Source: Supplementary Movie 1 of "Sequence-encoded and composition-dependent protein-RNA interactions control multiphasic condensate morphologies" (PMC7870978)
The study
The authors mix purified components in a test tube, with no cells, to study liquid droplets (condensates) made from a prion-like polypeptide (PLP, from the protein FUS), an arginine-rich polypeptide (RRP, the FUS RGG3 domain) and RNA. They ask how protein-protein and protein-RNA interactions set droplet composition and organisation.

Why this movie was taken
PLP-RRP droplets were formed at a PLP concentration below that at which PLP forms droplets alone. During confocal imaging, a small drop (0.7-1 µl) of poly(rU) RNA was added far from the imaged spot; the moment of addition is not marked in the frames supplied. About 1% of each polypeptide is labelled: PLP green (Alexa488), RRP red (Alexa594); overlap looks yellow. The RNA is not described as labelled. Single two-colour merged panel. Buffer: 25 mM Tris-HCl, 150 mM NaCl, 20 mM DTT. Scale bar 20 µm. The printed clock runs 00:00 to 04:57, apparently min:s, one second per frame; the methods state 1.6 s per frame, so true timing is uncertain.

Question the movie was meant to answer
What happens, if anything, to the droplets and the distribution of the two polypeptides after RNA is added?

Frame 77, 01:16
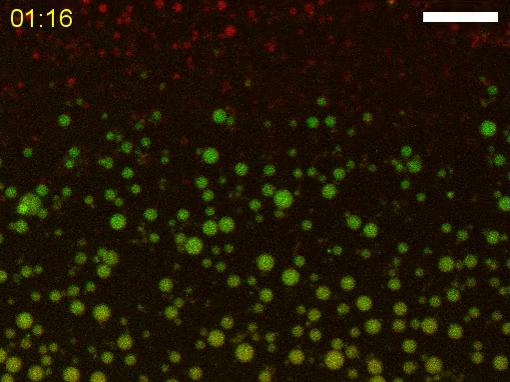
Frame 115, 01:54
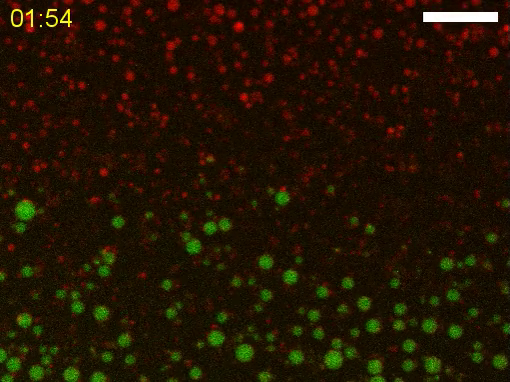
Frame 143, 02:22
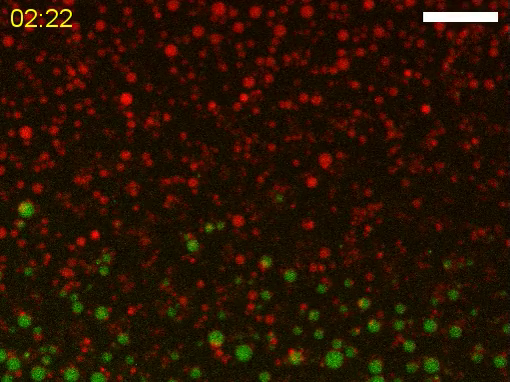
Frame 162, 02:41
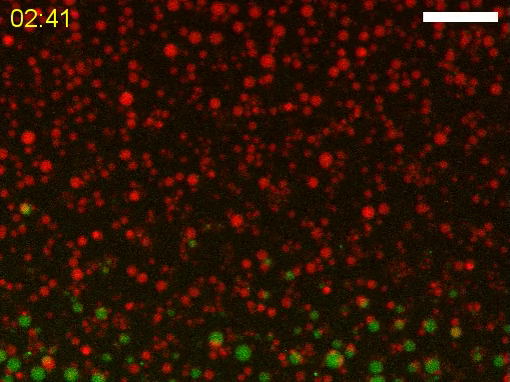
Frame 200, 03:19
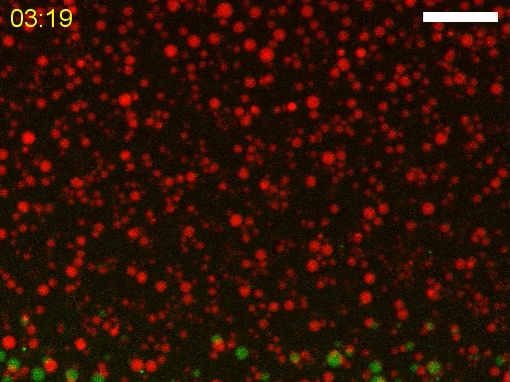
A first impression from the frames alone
RRP-loss and PLP-dissolution fronts separate as they travel, leaving long-lived RRP-poor PLP droplets. Frames: droplets lose most RRP signal while larger ones keep their size, then shrink. RRP loss reaches the far edge by about 01:54, yet PLP remains there past 03:57, while the lag near the clock edge is only about 20 clock seconds. The PLP boundary also appears to slow. Known: PLP is below its stand-alone threshold. Inference: the lag could reflect a little retained RRP enough to hold PLP, slow PLP escape, depletion of RNA by RRP condensates behind the front, or PLP released upstream raising the dilute pool and slowing dissolution downstream. The last would be a collective feedback between droplets.

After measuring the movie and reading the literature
Dissolving lags further behind as RNA spreads
When RNA strips one protein from two-protein droplets, loss of that partner crosses the field at a nearly steady speed, while dissolving of the remaining droplets takes longer with distance from the RNA side, most of all for large droplets in the far quarter; why is not settled.

When RNA reaches these droplets it removes the arginine-rich partner (RRP), leaving PLP below its stand-alone threshold, so the PLP remnant should dissolve. The first reader saw these two steps drift apart across the field. That is there. Half PLP loss follows half RRP loss in 146 of 149 droplets; the lag is 9 frames (median) in the nearest 23 and 48 in the farthest 48, and 47 of those 48 exceed the longest near lag. The trend holds within size classes, and droplet size, drift or repeated frames do not explain it. The RRP front is nearly linear in time; completion of PLP loss slows about five-fold.

Two parts of the first description need narrowing. Droplets do not generally keep their size until RRP is gone: 10% PLP loss comes after half RRP loss in only 83 of 149. And measured from 75% RRP loss, PLP is not delayed over the first 75 µm; only in the far quarter does it fall behind, by 26 frames. There, 13 of 17 large droplets keep most PLP for at least 20 frames with little red, but only 1 does for 70.

Why is untested: RNA is unlabelled, dilute PLP is uncalibrated, and there is one field. The reader's sharpest idea was collective feedback, tested by comparing crowded with isolated droplets. Regression favoured it, 3-4 frames per standard deviation of density (p = 0.004), with no effect on RRP timing. Stricter tests did not hold it up: closely matched pairs split 23 to 17 (p = 0.27), loosely matched 28 to 15 (p = 0.033), and resampling spatial tiles gave intervals including zero. Shrink rate over all droplets shows no density effect, and the green rise between droplets does not follow local droplet area beyond the row trend. Density also increases along the RNA axis. I put a real collective contribution at about one in four.

The plainer reading is that far droplets are only weakly undersaturated because RNA reaches them at a lower dose and its effect builds slowly. Fig. 1a's graded threshold fits, as does dose-dependent dissolution in DNA condensates. Retained RRP is disfavoured as the sole hold by droplets with flat red signal, though a residue below the floor is possible. Movie S2, above the PLP threshold, has no dissolution front, so it cannot test the lag.

The paper reports the yellow-to-green-to-dissolved order and its whole-field average (Fig. 2b). In what I opened it does not plot the delay against distance or size. The measurement extends the paper; the principle is known.

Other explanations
1. Collective feedback (released PLP delays neighbours): about 25% as a real contribution, about 15% as main cause. Against, first: in matched pairs crowded droplets lasted longer in 23 and shorter in 17 of 44 pairs at tight matching (p = 0.27), 28 v 15 of 44 at loose matching (p = 0.033); for 25% PLP left p = 0.52 and 0.14. Resampling 20 spatial tiles, the effect interval includes zero (3.5 frames per SD, -0.1 to 6.4; 2.9, -0.8 to 6.1); shrink rate shows none (-8 to 8 in 100 x log units). Tile-level green rise does not follow local droplet area once row is allowed for. Background green was graded before RNA (13.8 v 10.1). Density rises along the RNA axis (area fraction 0.07 to 0.22), confounding distance. For: regression treating droplets as independent gives 3-4 frames per SD (permutation p = 0.004; 0.008 without near-touching droplets), RRP half-loss time none (p = 0.85), large droplets at y > 40 µm shrink more slowly when crowded (p = 0.004); neighbours on both sides count equally; background green rises during dissolution, about 2 counts at top, 5 at bottom.

2. Retained RRP holding PLP: about 20%. For: half PLP loss tracks 75% RRP loss over most of the field; an unseen residue below the red floor is possible. Against: far large droplets keep PLP with red flat (y 94 µm: red 32-37 while green falls 139 to 47); red left at 10% PLP loss falls with distance, 0.45 to 0.17 in large droplets.

3. Dilution by the added drop: about 15% as contributor. Fig. S16a argues against, but at 250 µM PLP and imaging RRP.

4. Size or focus artefact: under 5%.

5. Slow or gel-like PLP release: low; near droplets dissolve in about 10-15 frames.

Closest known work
Nearest: PMC7870978 (source; passages and figures opened): same movie, same two-step order and whole-field average; left over is the growth of the lag with distance and size.
PMC10907372, Dynamic control of DNA condensation (passages opened): invader dose and diffusion set how fast condensates dissolve; same principle as the favoured reading, but well-mixed DNA nanostars with no spatial front in the passages read.
PMC11082165, Phase-separated droplets swim to their dissolution (passages opened): a pH front dissolves a field of BSA droplets; motion is the focus, no two fronts.
PMC12373509, Ballistic diffusion fronts (passages opened): linear-in-time front inside a DNA condensate; resembles only the near-linear RRP front.
Slower dissolution near saturation and among neighbours is established droplet physics; no opened paper reports it for this switch. Searches: checks.

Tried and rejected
My first draft led with crowding; two stricter tests (matched pairs, tile bootstrap) did not uphold it, so it is now a rival. My first draft also said PLP persists 70-100 frames with red at its floor; counting shows 1 of 17 reaches 70. Pure two-threshold diffusion: rejected by superlinear, size-dependent lag. Size gradient: none found. Crowding on shrink rate over all droplets: null. Green rise against local droplet area: none beyond the row trend. Upstream-only shielding: no asymmetry. Several radii, targets and subsets were tried, so crowding p values are uncorrected. Checks failed on syntax errors.

